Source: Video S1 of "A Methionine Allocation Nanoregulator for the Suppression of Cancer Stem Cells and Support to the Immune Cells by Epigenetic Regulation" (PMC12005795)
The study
The authors build a nanoparticle (AS-F-NP) from a fluorinated polycation crosslinked with an oxaliplatin prodrug. It carries siRNA against the methionine transporter Lat4 and is coated with the DNA aptamer AS1411, which binds nucleolin on tumour cells. They test its delivery and effects in cultured tumour cells and in mice.

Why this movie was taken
It belongs to the tests of how cultured B16-F10 mouse melanoma cells handle the particles. Living cells were first stained for 15 min with Hoechst 33342 (nuclei, blue) and LysoTracker Green (lysosomes, green). AS-F-NP carrying Cy5-labelled siRNA (red) was then added and imaging was started. One fixed region was filmed by confocal microscopy in a single merged panel, one image every 3 min for 6 h (121 frames). No clock is printed; the length of the white scale bar is not stated for the movie.

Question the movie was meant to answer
Where is the siRNA signal over time relative to the cells, their nuclei and their lysosomes, and does it overlap with the lysosomes?

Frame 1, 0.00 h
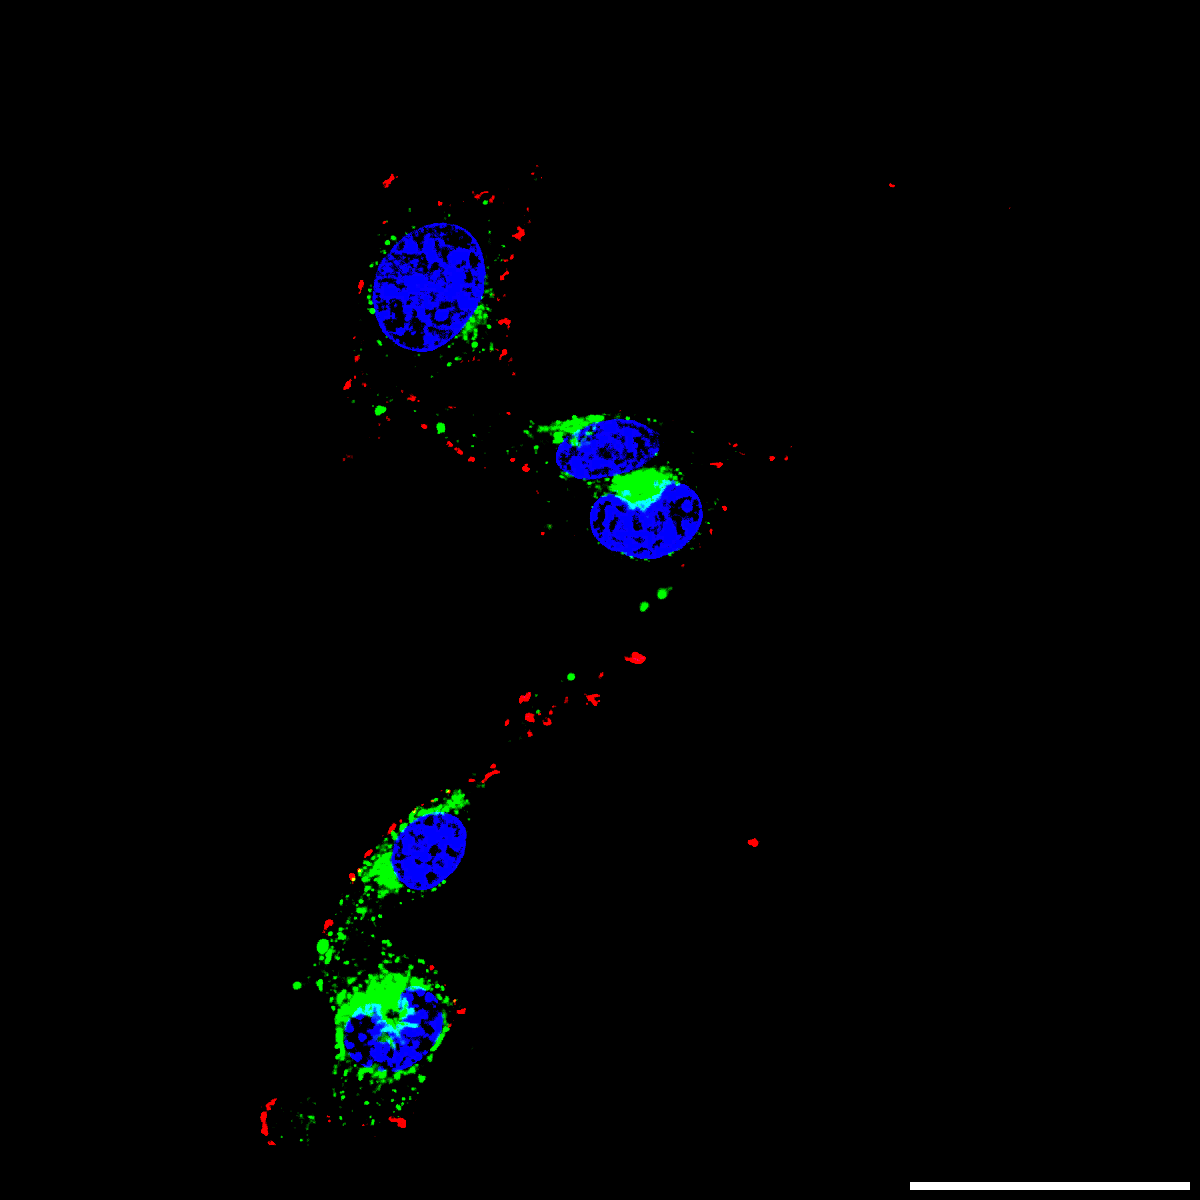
These B16-F10 melanoma cells are meeting siRNA-carrying particles that they would normally engulf by endocytosis and pass through acidifying endosomes to degradative lysosomes. To silence Lat4, the siRNA must instead reach the cytosol, where RISC works, so the experiment asks whether the Cy5 label enters the lysosomes, stays there or separates from them. LysoTracker accumulates in any acidic compartment, so it probably marks late endosomes as well as lysosomes. Cy5 reports the labelled siRNA, or its fragments, rather than the intact particle.

Five interphase nuclei are in view, and most cells gather their acidic compartments in a dense cluster beside the nucleus, with smaller vesicles scattered outward. The largest, uppermost cell has only sparse ones. Where LysoTracker overlaps Hoechst, lysosomes probably lie over or in a fold of the nucleus, not inside it.

The siRNA is still at the binding or earliest uptake stage: Cy5 clumps trace the apparent margins and processes of the cells, while very few lie on open substrate. That fits adhesion to cells, through nucleolin or simply the polycation's charge; this movie cannot separate the two. Cy5 is absent from the nuclei and meets LysoTracker only at a few specks along the lower pair of cells.

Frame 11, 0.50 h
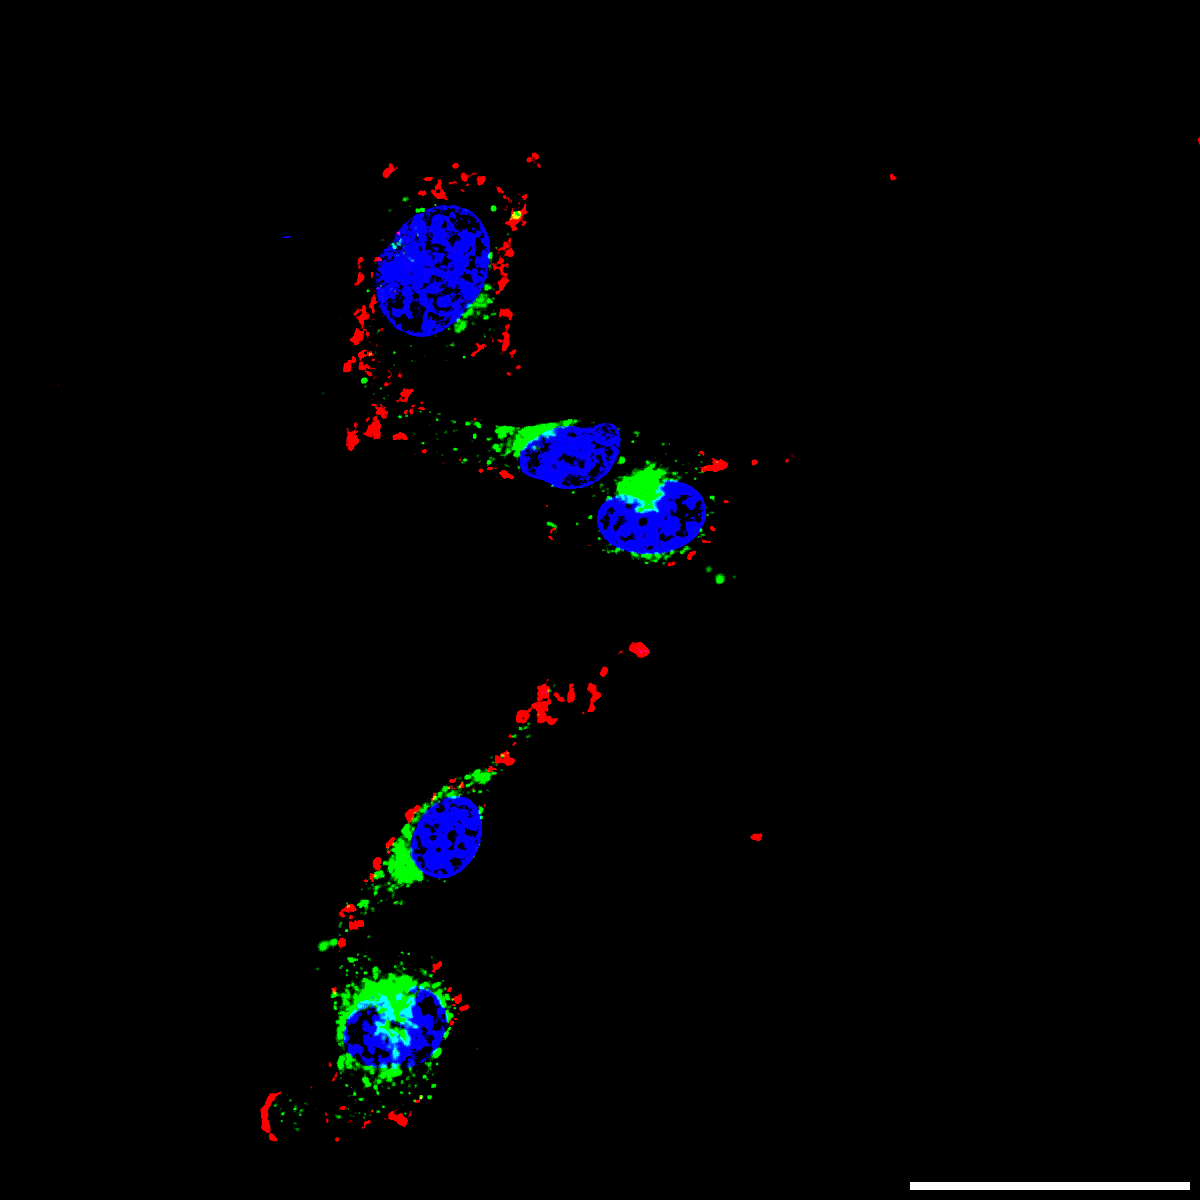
Binding is outpacing delivery to lysosomes. Over this half hour the cells steadily gather more siRNA, with the Cy5 clumps becoming larger and more numerous along their margins and processes, while the open substrate stays almost bare. This strengthens the case for adhesion to cells rather than settling. The growing clumps probably hold many particles, arriving one after another or drawn together in the membrane. Without a membrane marker, particles still outside cannot be told from those in newly formed, not yet acidic endosomes.

The uppermost cell gains most, becoming nearly ringed by Cy5 although its acidic compartments are sparse, so capture does not track lysosome abundance. At its margin, one LysoTracker-positive vesicle overlaps Cy5 from about 0.4 h, possibly an early arrival in an acidic endosome, or simply two structures lying close together. The dense perinuclear clusters of the other cells remain essentially free of Cy5, as do the nuclei. The middle two cells' nuclei meanwhile move apart, consistent with ongoing motility.

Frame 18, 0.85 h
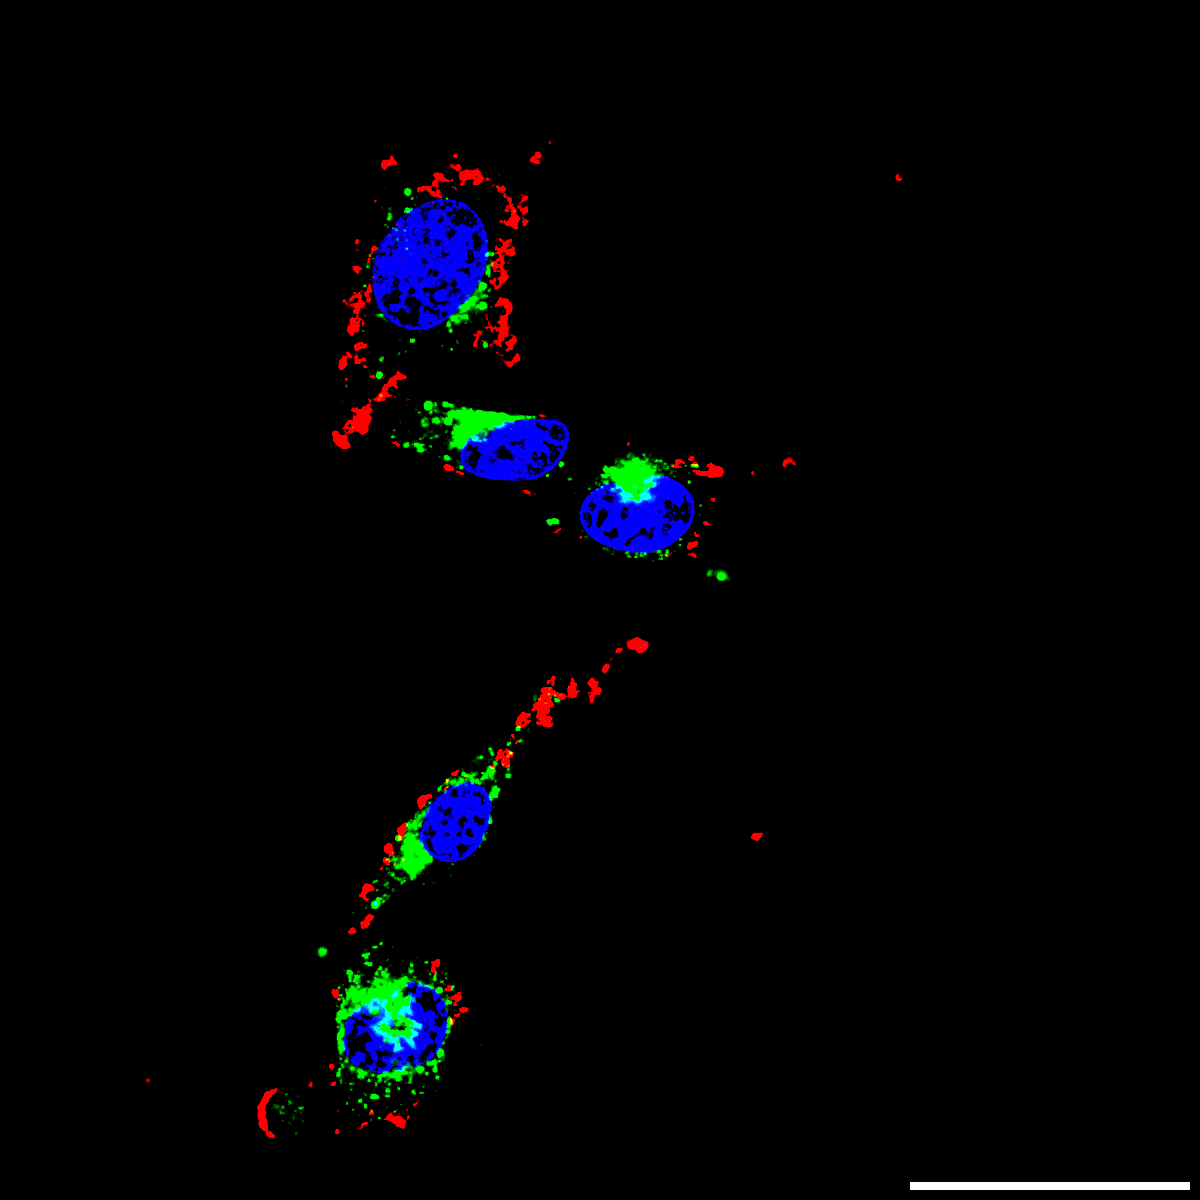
Uptake is still held at the cell periphery. In the uppermost cell, Cy5 clumps along the margins merge into larger aggregates, so particles are probably being gathered together as well as newly captured. A compact Cy5 mass also builds between this cell's lower corner and the left middle cell. A trail of acidic vesicles runs toward it from the left middle cell's cluster, so it probably coats that cell's leading edge. The perinuclear acidic clusters and the nuclei remain largely free of Cy5. Small overlaps with LysoTracker come and go, mainly along the spindle-shaped cell and its upper process, where acidic vesicles now lie among the clumps. Those could be brief contacts or first fusions, not established lysosomal delivery. The overlap at the uppermost cell's margin is gone by 0.55 h, weakening the idea of a stable early arrival there.

The left middle cell moves its nucleus steadily toward the uppermost cell by a little over half a nuclear length, with its acidic cluster ahead of it. The spindle-shaped cell shifts its nucleus toward its upper process, while Cy5 clumps on its opposite tail draw inward and one LysoTracker-positive body stays behind, consistent with tail retraction. Cy5 clumps farther along the upper process barely move, so they may be anchored at adhesive sites.

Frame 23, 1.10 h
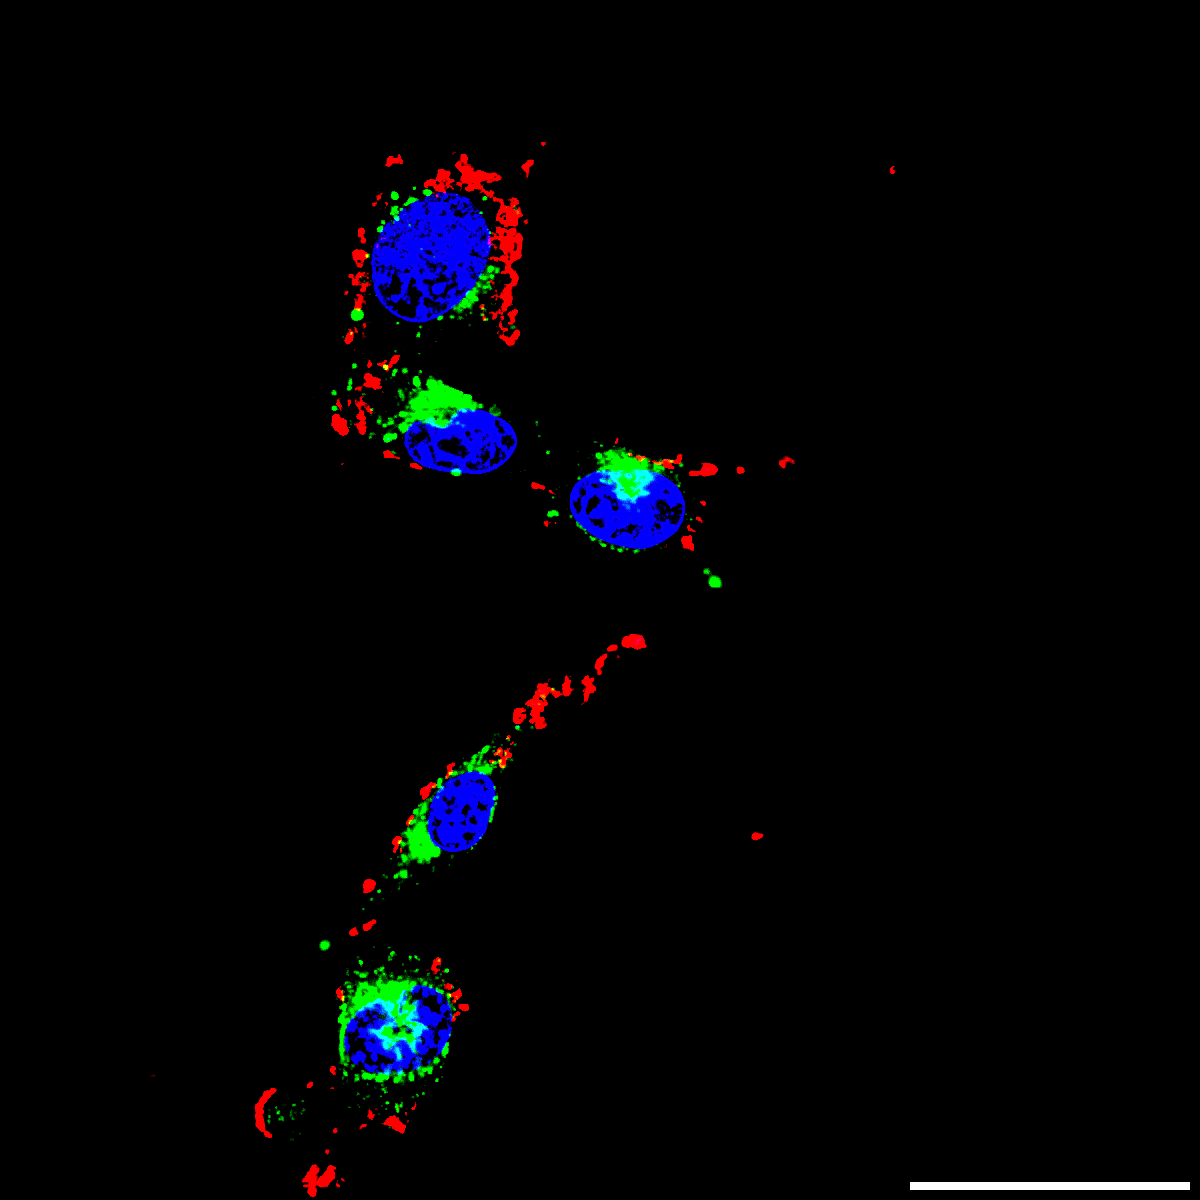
Cy5-siRNA and acidic compartments begin to share the same cytoplasm, mainly because a cell moves rather than because the label travels inward. The left middle cell advances its nucleus steadily by about another half nuclear length, acidic cluster leading. The compact Cy5 mass ahead of it breaks into smaller clumps, with LysoTracker-positive vesicles now among them and a few overlaps, strengthening the view that this label lies on its leading edge. Fragmentation could reflect membrane remodelling or the start of endocytosis.

The uppermost cell consolidates Cy5 into a nearly continuous band along its right margin. Tiny Cy5 spots at its nuclear edge probably lie above or below the nucleus. In the right middle cell, the acidic cluster, until now seated mostly in a notch of the nucleus, comes to overlap the nucleus about twice as widely as the notch narrows. Either the nucleus or the cluster is probably shifting vertically. Cy5 clumps reach the cluster's rim, with slight overlap by the end, but the cluster cores stay Cy5-free.

Near the lowermost cell, a large Cy5 aggregate appears between 0.95 and 1.00 h, too abruptly for gradual accumulation; it probably drifted in or entered focus.

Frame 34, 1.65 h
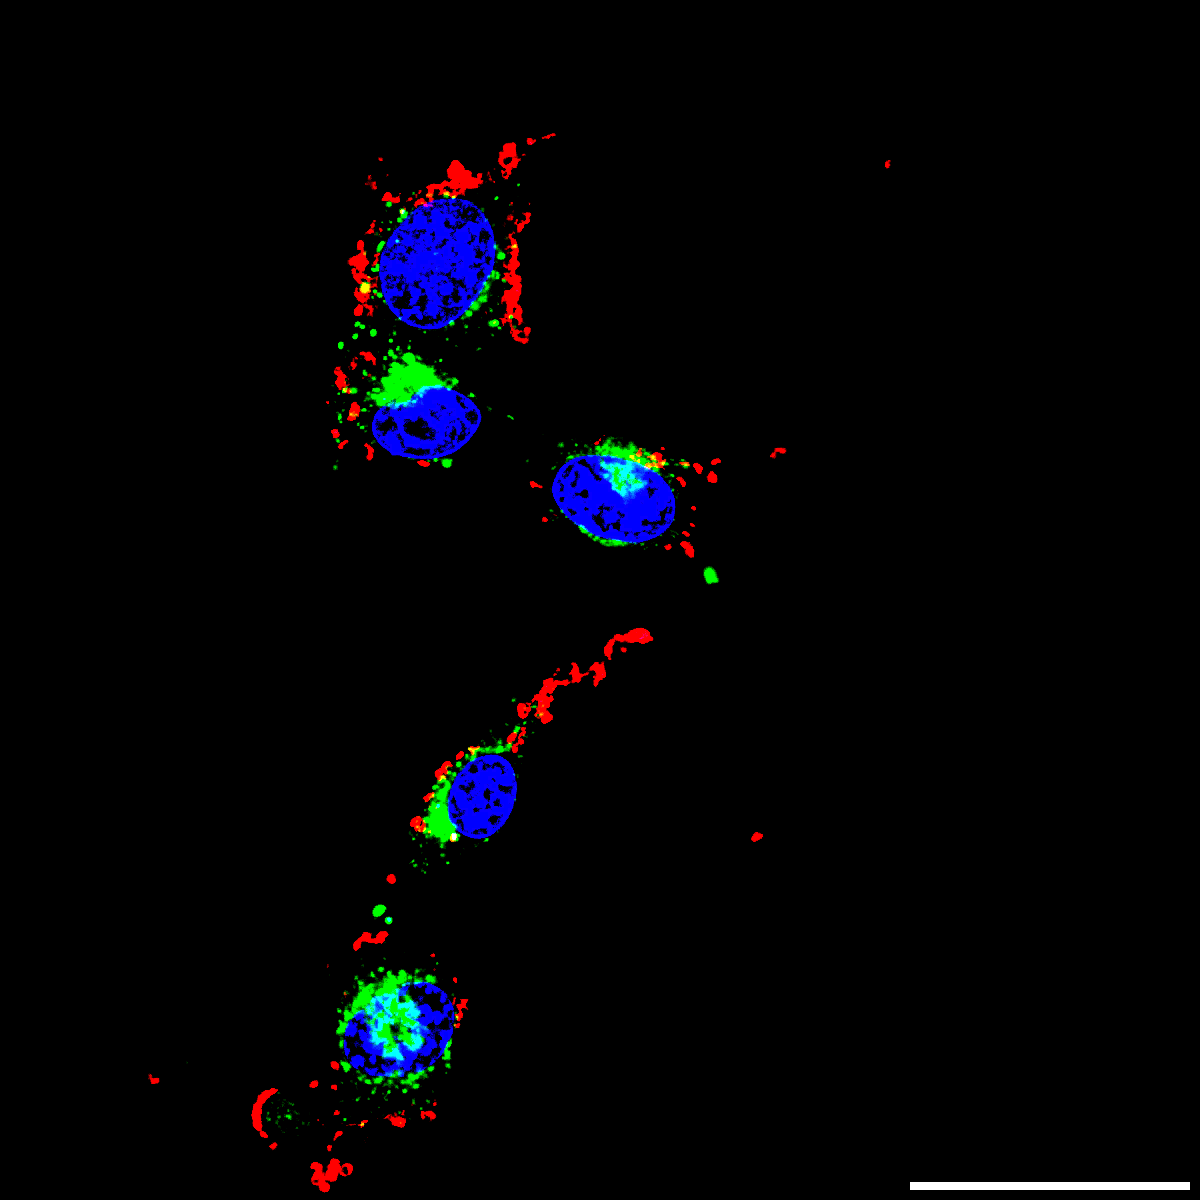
Cells are drawing themselves together, which brings Cy5-siRNA and acidic compartments close without showing that they fuse. In the uppermost cell, the label now lies about a fifth nearer the nuclear centre than at 0 h, and outlying acidic vesicles of the lower two cells have drawn in too. Retracting margins could therefore carry bound particles inward as readily as endocytosis. In the right middle cell, Cy5 clumps close in along the upper right flank, and overlap with LysoTracker at the perinuclear cluster's rim persists from about 1.4 h, more steadily than the earlier contacts. Across all cells only about 5% of Cy5 overlaps LysoTracker, no more than crowding alone would produce, so stacked structures remain a good explanation.

The right middle cell's nuclear outline enlarges by about a sixth as the notch beside its acidic cluster nearly closes. The nucleus may be flattening or sliding past the cluster, or the cell may be shifting vertically. The uppermost and spindle-shaped cells' nuclei keep their size, so a focus change of the whole field is unlikely.

In the spindle-shaped cell, several Cy5 spots overlap the cluster's outer edge. At the uppermost cell's left margin, one acidic body overlaps Cy5 variably from about 1.3 h and shifts upward. The left middle cell's nucleus nearly pauses, then steps forward between about 1.4 and 1.55 h. The acidic body left behind the spindle-shaped cell now moves toward it, supporting tail retraction.

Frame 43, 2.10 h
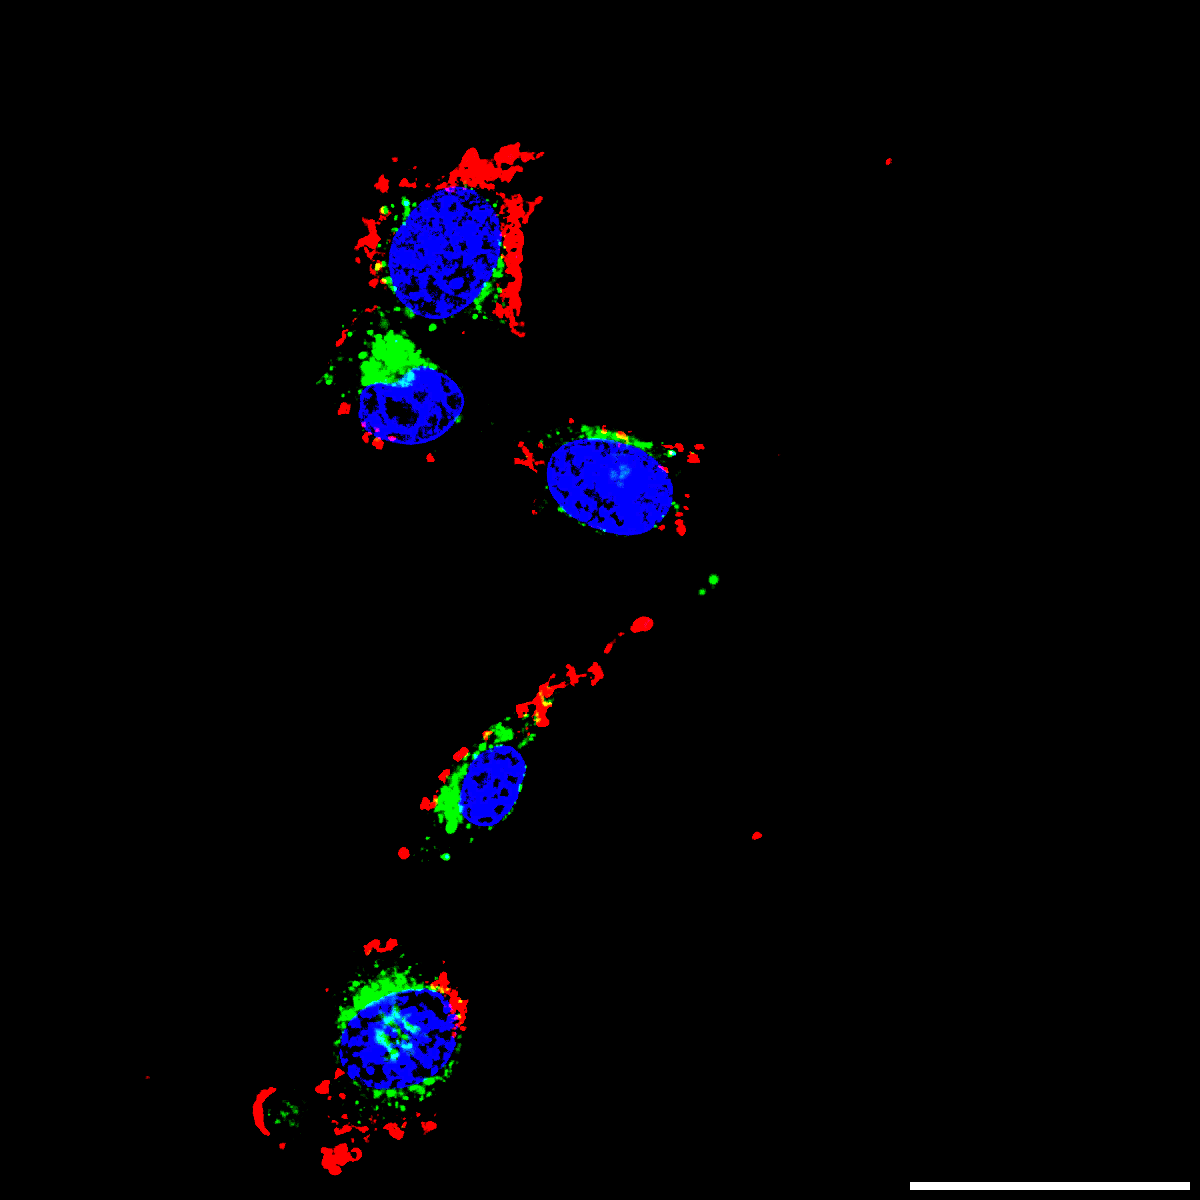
In the spindle-shaped cell, acidic compartments advance to meet the Cy5-siRNA rather than the label moving inward. The nucleus keeps shifting toward the upper process and LysoTracker-positive vesicles extend into its base, overlapping Cy5 clumps that barely move. This could mark fusion with newly acidified endosomes, or vesicles passing beside surface-bound particles.

In the left middle cell, Cy5 gathers beside the acidic cluster with small overlaps from about 1.9 h, then largely disappears there between 2.0 and 2.1 h as the nucleus steps forward. That is too quick to read as degradation; clumps probably moved or left the focal plane. The right middle cell retains only a thin, variable overlap at the cluster's rim. In this cell and the lowermost one, LysoTracker over the nucleus fades while the nuclear outline enlarges by roughly another sixth. The optical section is probably cutting more nucleus and less cluster, through nuclear flattening or vertical movement, so this is not evidence of lysosomal loss or endosomal escape.

The uppermost cell rebuilds its right-hand Cy5 band, showing that much label remains peripheral. The detached acidic body pauses with a small backward step until about 1.85 h, then travels roughly a nuclear length to the spindle-shaped cell's rear by 2.1 h. That fits tail retraction or transport along a thin trailing fibre.

